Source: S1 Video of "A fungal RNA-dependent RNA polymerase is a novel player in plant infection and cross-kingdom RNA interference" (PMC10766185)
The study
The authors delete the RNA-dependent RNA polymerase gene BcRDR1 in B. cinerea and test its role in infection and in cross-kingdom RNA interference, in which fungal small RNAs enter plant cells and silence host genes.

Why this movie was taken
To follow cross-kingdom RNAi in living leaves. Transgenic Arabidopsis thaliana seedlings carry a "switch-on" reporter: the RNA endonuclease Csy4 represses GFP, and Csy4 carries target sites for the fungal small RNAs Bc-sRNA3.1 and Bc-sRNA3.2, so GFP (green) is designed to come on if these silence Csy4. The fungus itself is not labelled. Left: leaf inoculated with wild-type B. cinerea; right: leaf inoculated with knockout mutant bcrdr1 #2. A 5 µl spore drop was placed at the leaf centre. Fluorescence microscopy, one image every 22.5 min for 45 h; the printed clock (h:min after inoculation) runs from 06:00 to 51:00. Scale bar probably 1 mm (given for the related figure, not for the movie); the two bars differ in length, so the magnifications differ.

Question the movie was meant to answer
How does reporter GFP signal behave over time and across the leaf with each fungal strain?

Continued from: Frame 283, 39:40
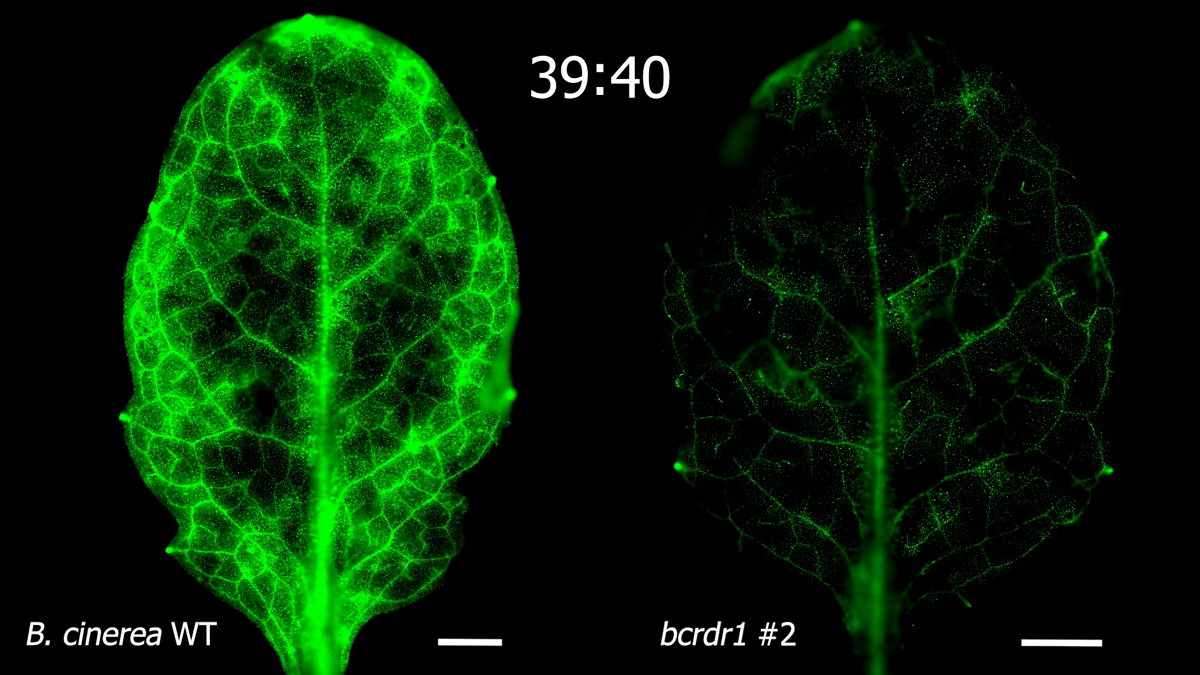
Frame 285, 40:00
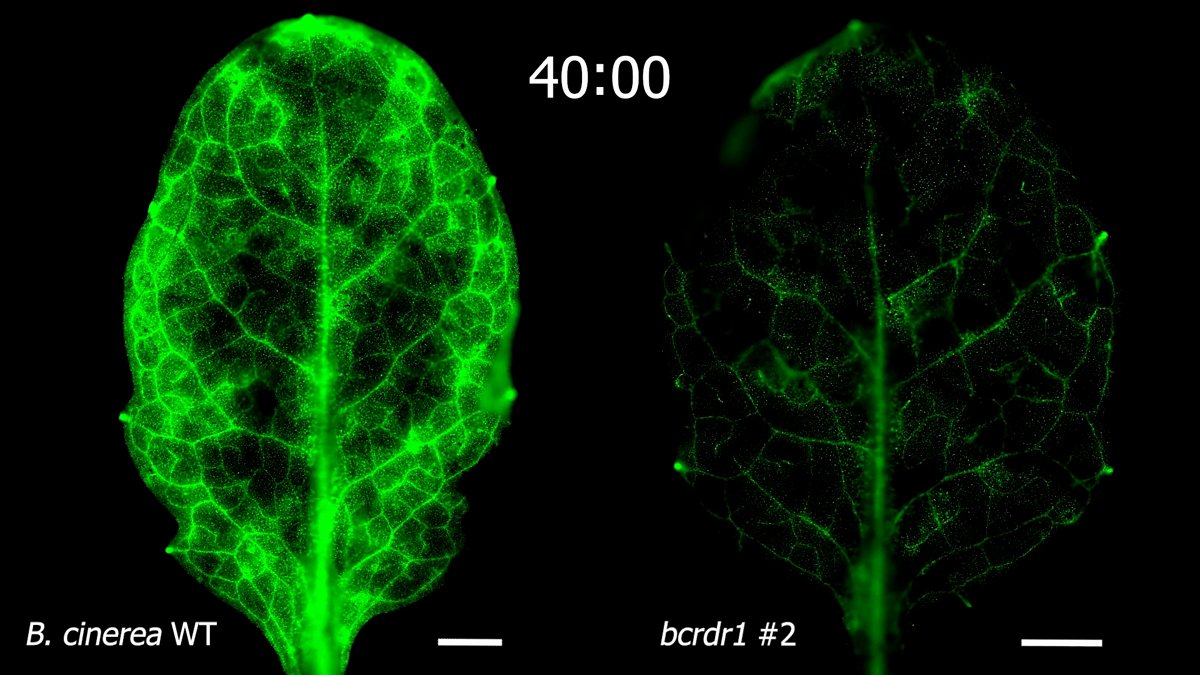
The leaves offer no new evidence over these 20 minutes, because both clock readings show the same exposure. The filled-in marginal loops and tip, the darker central lamina, the small dark patch and the ragged lower margin of the wild-type-infected leaf are simply shown again, as are the veins, sparse puncta and curled tip of the bcrdr1 leaf. Whether the margin is still receding, or whether focus is steady, cannot be judged from the pair.

The state they show is still informative. Under wild-type Botrytis the leaf stands nearly nine times above its early low, while under bcrdr1 it stands a little more than twofold above its own. The difference is one of degree and timing, since both leaves rose alike at first. Whether weaker small-RNA delivery or slower infection keeps the second leaf from climbing further stays open.

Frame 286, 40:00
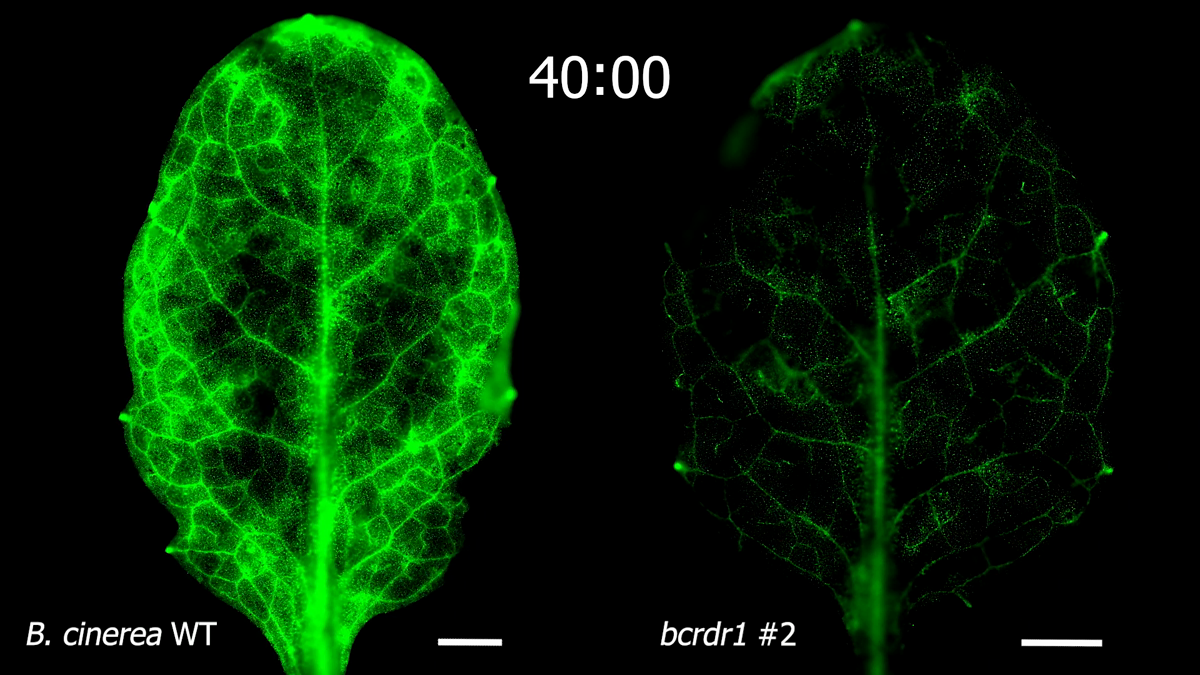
The wild-type-infected leaf takes a small lasting step up, about 3 to 4%, and the bcrdr1 leaf a similar small step down, about 2%. Fine puncta between the veins of the wild-type-infected leaf look denser across the whole lamina at once. One imaging step is too short for Csy4 loss to yield new mature GFP, so this probably reflects how the video is encoded, releasing changes that had been building over the preceding hours. The dark patch beside the midrib and the ragged lower margin keep their outlines.

Fine veins still cross the dim central lamina unbroken, with puncta between them. Wholesale collapse of tissue under the drop is therefore an unlikely reason for the lower signal there, although vein walls can autofluoresce after cells die. Later or weaker reporter activation, or milder damage, remains possible.

The bcrdr1 leaf keeps its pattern of veins, sparse puncta and hazy patch, so the pair adds nothing on whether reduced small-RNA delivery or slower infection holds it back.

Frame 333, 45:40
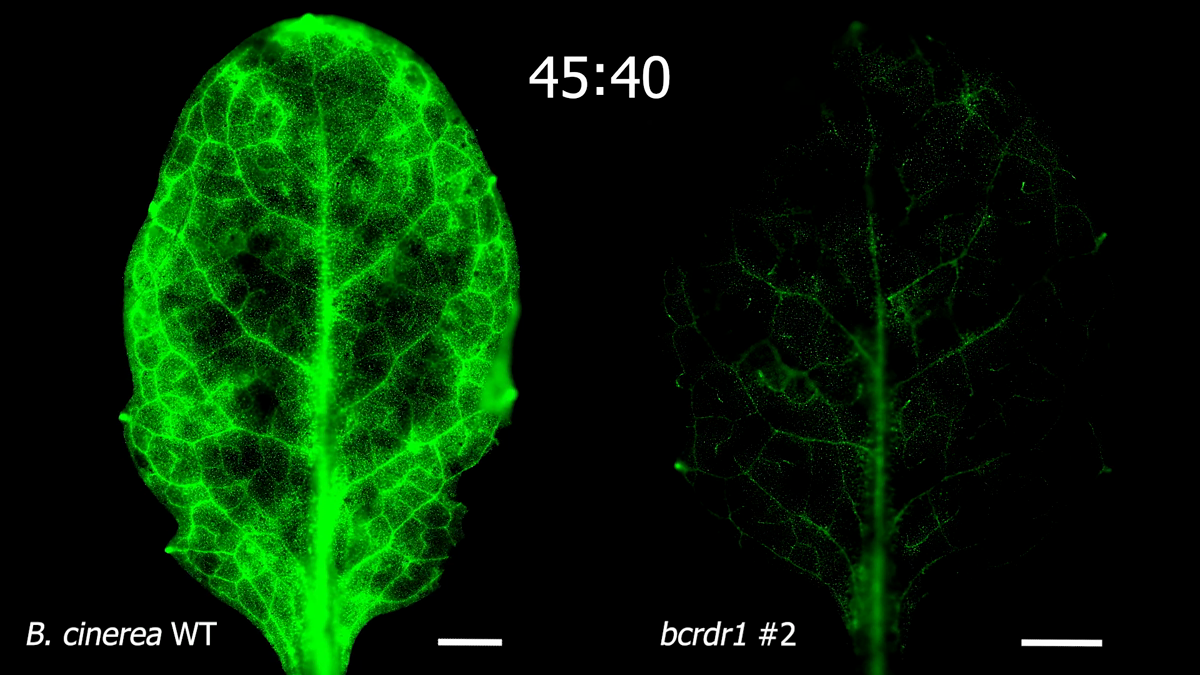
The wild-type-infected leaf slows its reporter gain and reaches a plateau at about 44 to 45 h. The margins and tip add only a few percent, while the still-dim central lamina gains more, roughly 15%, and the dark patch beside the midrib goes on shrinking. GFP synthesis may now be balanced by turnover and cell damage, although the brightest tissue also saturates the image. The ragged lower margin recedes a little further. A small round dark spot starts to form in the upper lamina near 45 h, perhaps the first cells dying inside the blade.

The bcrdr1 leaf loses more than 40% of its signal. Its curled tip fades, then the lower margin on one side, and the loss moves up that side and inward, taking veins and teeth progressively while the midrib and opposite veins persist, somewhat dimmer. Such a sweep fits tissue dying or drying from the edge, with loss of both GFP and vascular autofluorescence, though an edge leaving focus may contribute. If this is death, the mutant damages tissue after only a modest, roughly twofold reporter rise, and slower infection would explain the weak reporter less well; the unlabelled fungus leaves that open.

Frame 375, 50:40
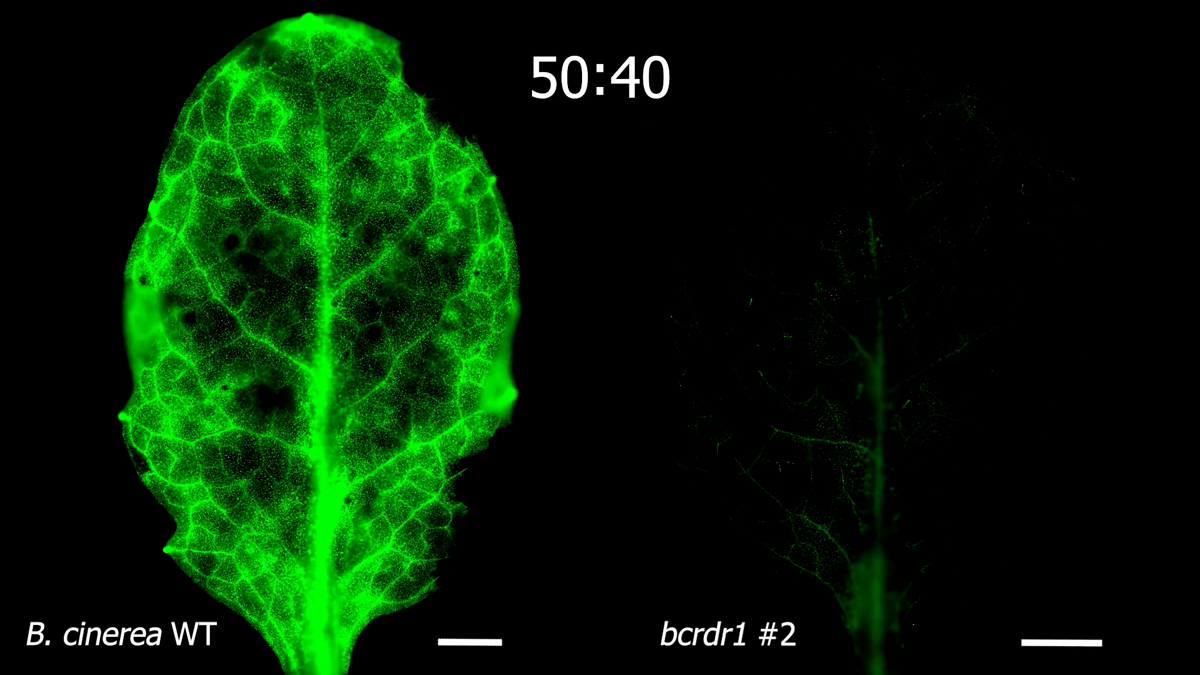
The wild-type-infected leaf has stopped gaining GFP and is now losing it from discrete patches, probably where cells are dying. Near the tip, tissue just inside one margin darkens at about 46:30 while its rim still glows; the rim then goes too, and the notch extends along the edge toward the base within hours. The lower ragged margin recedes again after about 48 h. Small round dark spots widen in the lamina, and the patch beside the lower midrib, which had been filling in, enlarges abruptly after about 49 h. Edge curling cannot explain these internal losses. GFP is stable, so such quick loss suggests cell rupture, or quenching as tissue acidifies (Botrytis acidifies host tissue, PMC11253612). Veins and neighbouring tissue stay bright, and the leaf total falls only about 4%, so repression has not returned leaf-wide.

The bcrdr1 leaf fades throughout to about a third of its starting level: the margins and tip disappear first, then the inner veins, with the midrib dimming and a hazy base lasting longest. Tissue death or drying could remove both GFP and autofluorescence, but the leaf sinking out of focus may contribute. The fading follows a modest early rise without the later climb seen under wild-type Botrytis, which fits reduced small-RNA delivery without proving it.

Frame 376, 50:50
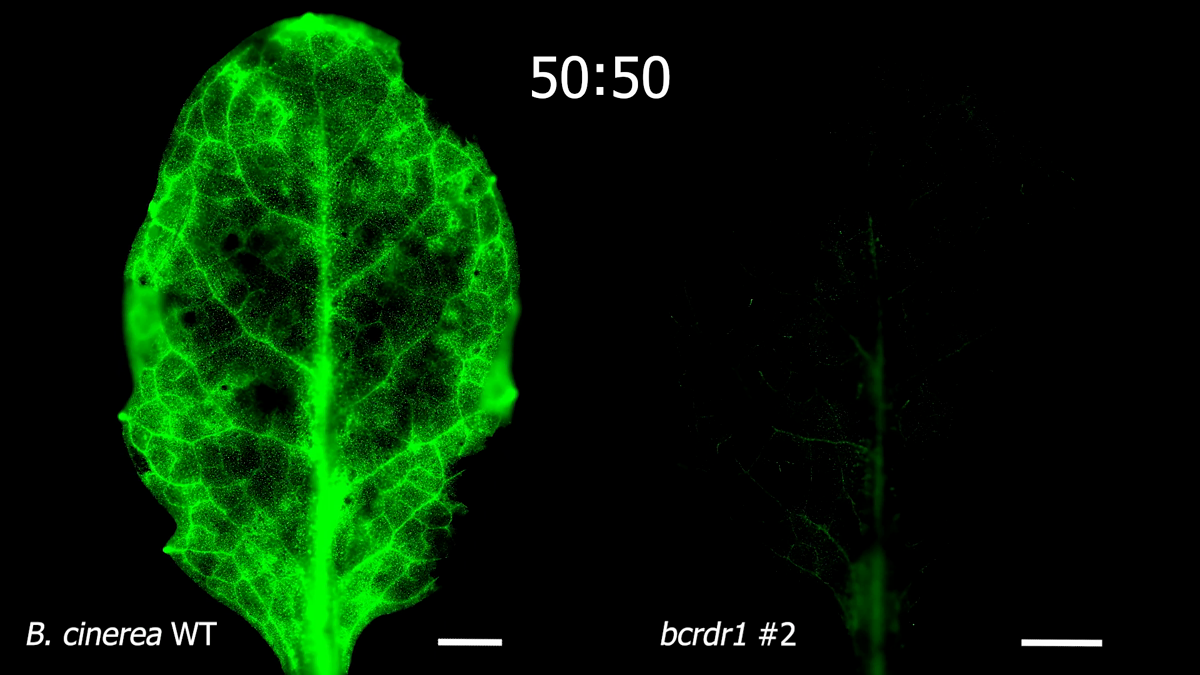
Both leaves lose a little signal in a step that fits the decline already under way, about 3% in the wild-type-infected leaf and about 20% of the little that remains in the bcrdr1 leaf. In the wild-type-infected leaf, the margin notch, the round dark spots and the patch beside the lower midrib keep their outlines, while the veins and marginal tissue around them stay bright. Ten minutes is less than one imaging step, and the whole leaf dims at once, so the video encoding is probably catching up with slower loss. Cell death is a likely cause of the dark spots, but unlabelled fungal growth or fluid lying over living cells could also block their signal.

In the bcrdr1 leaf, the faint puncta near the tip and the fine lower veins dim, while the midrib and hazy base persist, continuing the fading toward the midrib. The final contrast fits BcRDR1-dependent small-RNA delivery, yet by now the mutant side is also losing its baseline signal, so differences in infection progress or leaf condition weigh more heavily than they did at 40 h.

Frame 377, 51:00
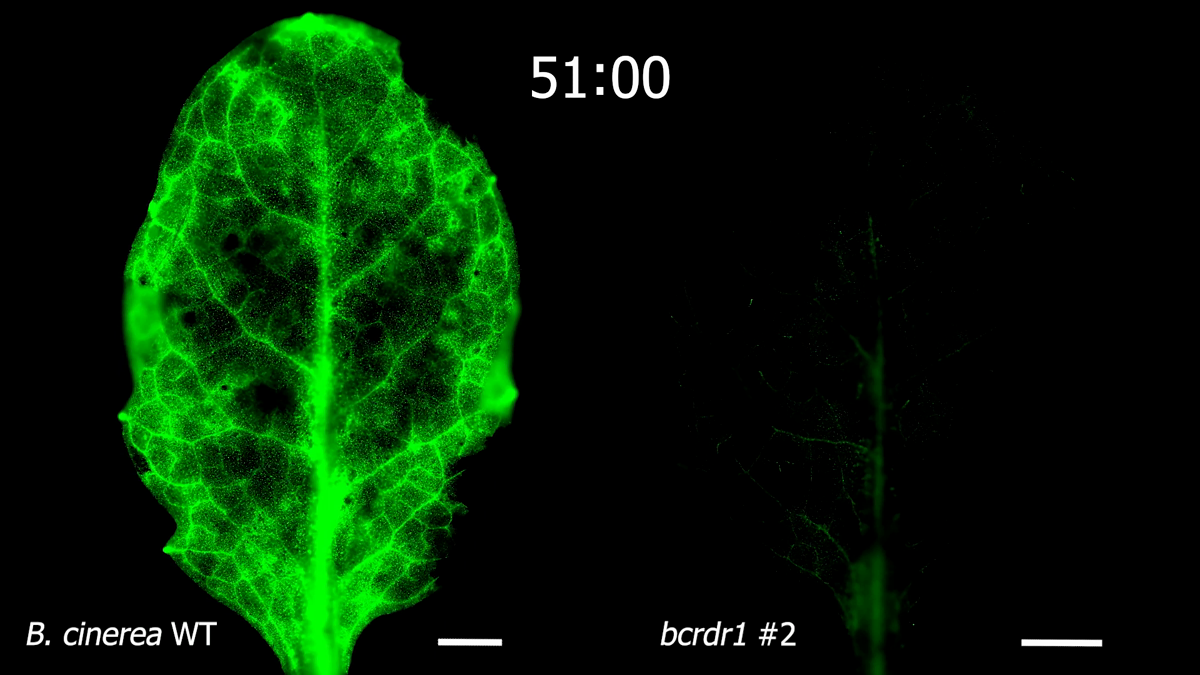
The last two clock readings show the same exposure, so these 10 minutes cannot report either GFP gain or local loss. In the wild-type-infected leaf, the bright veins and marginal tissue, the dimmer central lamina, the margin notch and the dark spots end the record. In the bcrdr1 leaf, only a faint midrib, vein fragments, puncta and a hazy base remain.

The movie ends with strong, margin-weighted reporter activation under wild-type Botrytis. Under bcrdr1 the leaf rose about as much in proportion until 23 h, held roughly two and a half times its early low until about 34 h, and then faded below its start. The difference between strains is therefore the later, much larger climb, which fits BcRDR1 promoting delivery of the sensed small RNAs. However, the signal never spread outward from the drop, the early rise was shared, and slower infection or a dying, defocused leaf could also keep the mutant side from climbing.

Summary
The Arabidopsis leaf cells sense fungal small RNAs: Csy4 cuts the GFP transcript, and if Bc-sRNA3.1 or Bc-sRNA3.2 silences Csy4, GFP can accumulate. At 6 h both leaves show only dim midribs, veins, tooth tips and puncta, probably leaky reporter plus autofluorescence. Both dip slightly, then rise from about 8 to 9 h, and by 23:10 each stands 2.6 to 2.8 times above its low. Both leaves also expand until about 23 h, by 8% and 3% in area.

After 23 to 25 h they part. Under wild-type Botrytis the signal climbs faster, fills tissue within the marginal vein loops and at the tip, then gains later in the central lamina, and plateaus at about 45 h, nearly ten times above its low. A lower margin darkens from about 34 h; from about 46:30 a second margin notches and dark spots widen, probably through cell death.

The bcrdr1 leaf holds its gain to about 34 h, declines slightly, and after 40 h fades from one margin inward, leaving a faint midrib, vein fragments and hazy base at 51:00.

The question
The movie answers this partly. It clearly shows how the signal behaves: under wild-type Botrytis it rises for over 30 h and is strongest along veins, margins and tip, with no front spreading from the drop. Under bcrdr1 it rises modestly, levels off, then falls below its starting level. Frames 17:10 and 23:10 show the similar early rise, 28:20 and 34:10 the divergence, and 40:00 the large contrast; 51:00 shows local loss in one leaf and near-complete loss in the other.

The cause is less clear. The shared early rise does not need BcRDR1. The later climb fits BcRDR1-dependent small-RNA delivery, but there is one leaf per strain, no fungal marker and no uninfected control, and display values clip in the dimmest and brightest tissue. Slower infection, stress responses, autofluorescence or poor leaf condition remain possible. The contrast from 28 to 40 h is the safest, because it largely precedes the mutant leaf's fading.

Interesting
First, both leaves brighten alike until about 23 h. Incomplete Csy4 repression, handling stress or BcRDR1-independent small RNAs could explain this. I am confident of the shared rise, not its cause. Uninfected leaves and a scrambled-target reporter under the same imaging would show how much is unrelated to the fungus.

Second, the wild-type rise is strongest away from the drop, and the centre follows later. A related reporter with downy mildew switched on only around hyphae (PMC7297541), so a mobile signal, stronger reporter expression near veins or a general stress response needs testing. I am confident of the pattern, not the cause. Small-RNA sequencing of centre versus margin would help.

Third, both leaves lose signal late, in different ways: separate spots and margins under wild-type Botrytis, with veins behind the edge staying in place, and an edge-to-midrib sweep under bcrdr1. Cell death, drying, GFP quenching by acid, fungal cover or, for the mutant leaf, focus could contribute. I am confident of the losses, moderately that cells die. A tagged fungus with a viability dye, brightfield imaging and fungal DNA measurement would separate these.

